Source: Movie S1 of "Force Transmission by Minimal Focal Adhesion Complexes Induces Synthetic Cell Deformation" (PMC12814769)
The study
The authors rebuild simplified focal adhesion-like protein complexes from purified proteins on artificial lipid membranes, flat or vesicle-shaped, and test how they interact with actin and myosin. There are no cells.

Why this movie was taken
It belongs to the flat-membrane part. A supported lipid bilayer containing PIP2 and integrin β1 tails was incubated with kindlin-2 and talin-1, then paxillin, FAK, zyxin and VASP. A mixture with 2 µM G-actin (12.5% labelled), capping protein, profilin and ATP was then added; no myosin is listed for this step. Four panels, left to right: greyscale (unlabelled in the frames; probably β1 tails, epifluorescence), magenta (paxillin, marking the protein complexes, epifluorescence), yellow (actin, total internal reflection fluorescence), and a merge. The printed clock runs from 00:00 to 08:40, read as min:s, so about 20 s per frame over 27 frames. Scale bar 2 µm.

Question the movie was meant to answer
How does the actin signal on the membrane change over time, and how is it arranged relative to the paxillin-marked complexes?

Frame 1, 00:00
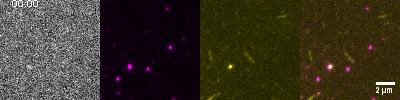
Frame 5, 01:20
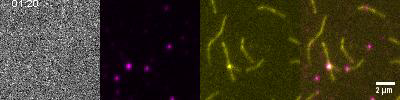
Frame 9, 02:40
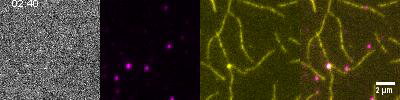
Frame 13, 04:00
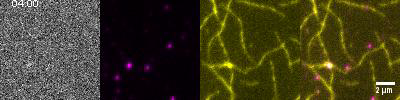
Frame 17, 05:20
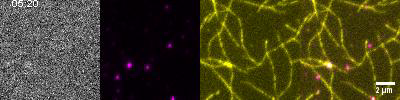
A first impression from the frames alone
Complexes start thickening actin at different times, minutes after filament contact. Seen: the hub has a filament at 00:20 and its wedge forms from about 03:00. The lower-edge complex has a filament by 02:20 and brightens from about 04:40. The faint lower punctum has a strand from the start and thickens by about 06:00. The dim upper punctum has a filament passing close to it from the first minute or so and builds its dense band from about 06:00. Two other contacted complexes, the hub's neighbour and the crossed one near it, never clearly thicken. All share the same solution, so a simple bulk clock does not explain the staggered onsets. Inference: contact may be necessary but not sufficient, followed by a slow or stochastic step such as VASP accumulation, reaching a threshold filament number, or the chance landing of a second filament that can be zipped. The sequence contact, lag, bundle would separate capture from amplification.

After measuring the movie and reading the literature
Adhesion-protein clumps gain extra actin at different delays
In one small field of a purified-protein membrane, actin thickened at 4 of 8 adhesion-protein clumps, usually minutes after a filament first came close; at 3 of those 4 extra filaments were seen by eye, but the cause of the delay was not tested.

Actin filaments grow over a flat membrane dotted with paxillin-marked adhesion complexes. The first reader proposed that complexes catch a filament, wait minutes, and then amplify actin, each at its own time.

What is seen, in one field: 4 of 8 complexes thicken and 4 of 8 never do. The hub's wedge begins at about 03:00, though it held bright actin in frame 1. The lower-edge, upper and faint lower complexes pass twice the single-filament level in frames 17-19, about 05:20-06:00, 10-16 frames after first contact. The edge complex is cut by the border. So delays exist, but the spread in onset is mainly hub against the rest; the spread in lags comes from contact times.

What explains them is not settled. The decisive tests (labelled VASP, varied actin, many complexes) are not available. By eye, extra strands accompany the rise at 3 of 4 complexes: the edge node gains a second and third strand in frames 15-17, the hub sends new strands leftward, and filaments cross the upper punctum before it brightens. The upper dense band first appears 1.5-2 um away from its punctum. But an automated strand count confirms a gain at only 1 of the 3 late complexes, the edge one. The lower strand triples with no new direction, after its far part had doubled at frame 13. Two complexes, upright and spot 7, have 3-4 strands around them and stay thin. These results go against a pure supply explanation.

Off-complex positions give context. 69 of 295 thicken, following a rise in surrounding actin of 12.7 against 2.6 at matched sites, a test that is partly circular; their onsets are spread over frames 13-26, so there is no field-wide clock. Lags at the three late complexes average 12.7 frames against 12.0 at shifted positions. Complexes may thicken more often, but weakly: P=0.055 with hub, 0.14 without. Nothing here singles out a delay specific to complexes.

I favour waiting for filaments, about 55%, with an internal slow step at about 20%. Zipping and VASP action are inferred, not imaged.

The source paper shows part of this in Figure 1d, uncommented; Figure 2a is an end state without timing. Vesicle Movie S2 shows uneven actin gain but cannot time contact. The nearest paper opened, PMC9479110, reports a delay before fascin bundling that shortens with more actin. What remains new is a description of such delays at 4 of 8 adhesion complexes in one movie.

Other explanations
(1) A slow or stochastic step inside the complex, about 20%. For: lags of 3-5 min, 4 of 8 contacted complexes never thicken, two of them with 3-4 strands around, and the lower strand triples with no seen arrival. Against: lags no longer than at shifted positions; at 3 of 4, extra strands by eye. VASP is not imaged.
(2) A local threshold in filament number, about 15%. For: the edge node brightens at three strands; off-complex thick fraction rises with strands. Against: upright (3) and spot 7 (4) stay thin.
(3) A field-wide clock, about 5%. For: three onsets in frames 17-19. Against: off-complex onsets are spread over frames 13-26 with only 17% in 17-19, so the three-way coincidence (P=0.057) may be chance.
(4) Size of the complex decides, about 3%: the two dimmest that thicken are dimmer than three that do not.
(5) Display or focus artefact, about 2%: neighbouring sites do not change together.

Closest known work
Nearest opened: PMC9479110: fascin bundling has a delay that shortens with more fascin and more actin, consistent with filament encounters, then zippers. Same: a wait before bundling. Differs: fascin in solution, no membrane complexes. What is left as new is only a description of such delays at individual adhesion complexes, 4 of 8 in one field.
PMC12814769 (source, opened): same movie, no lags.
PMC3281059 (opened): WCA beads; bundling raises barbed-end capture. Differs: no onset times.
PMC4543927 (opened): VASP plus lamellipodin bundles elongating filaments at 100 mM KCl; 50 nM VASP alone does not.
PMC7980258 (opened): heterogeneous tip complexes on bilayers in extract, offset of about 4 min between protein level and growth.
PMC11532549, PMC7682986, PMC11009352: search results only, not opened.

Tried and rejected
A field-wide clock, which my first draft leaned on: off-complex onsets are not synchronous. Threshold dependence: onsets stable at 75, 90 and 105. Complex brightness as predictor: no. Automated strand counts do not confirm arrival at the upper or lower site; core-ring step correlations are only 0.15-0.55. Enrichment by distance (41-46% of skeleton pixels within 5 px thick late on, against 4-19% further away) is inflated by the actin-loaded hub and is not counted as independent evidence. Drift, saturation, duplicates excluded. First script failed on a missing module.

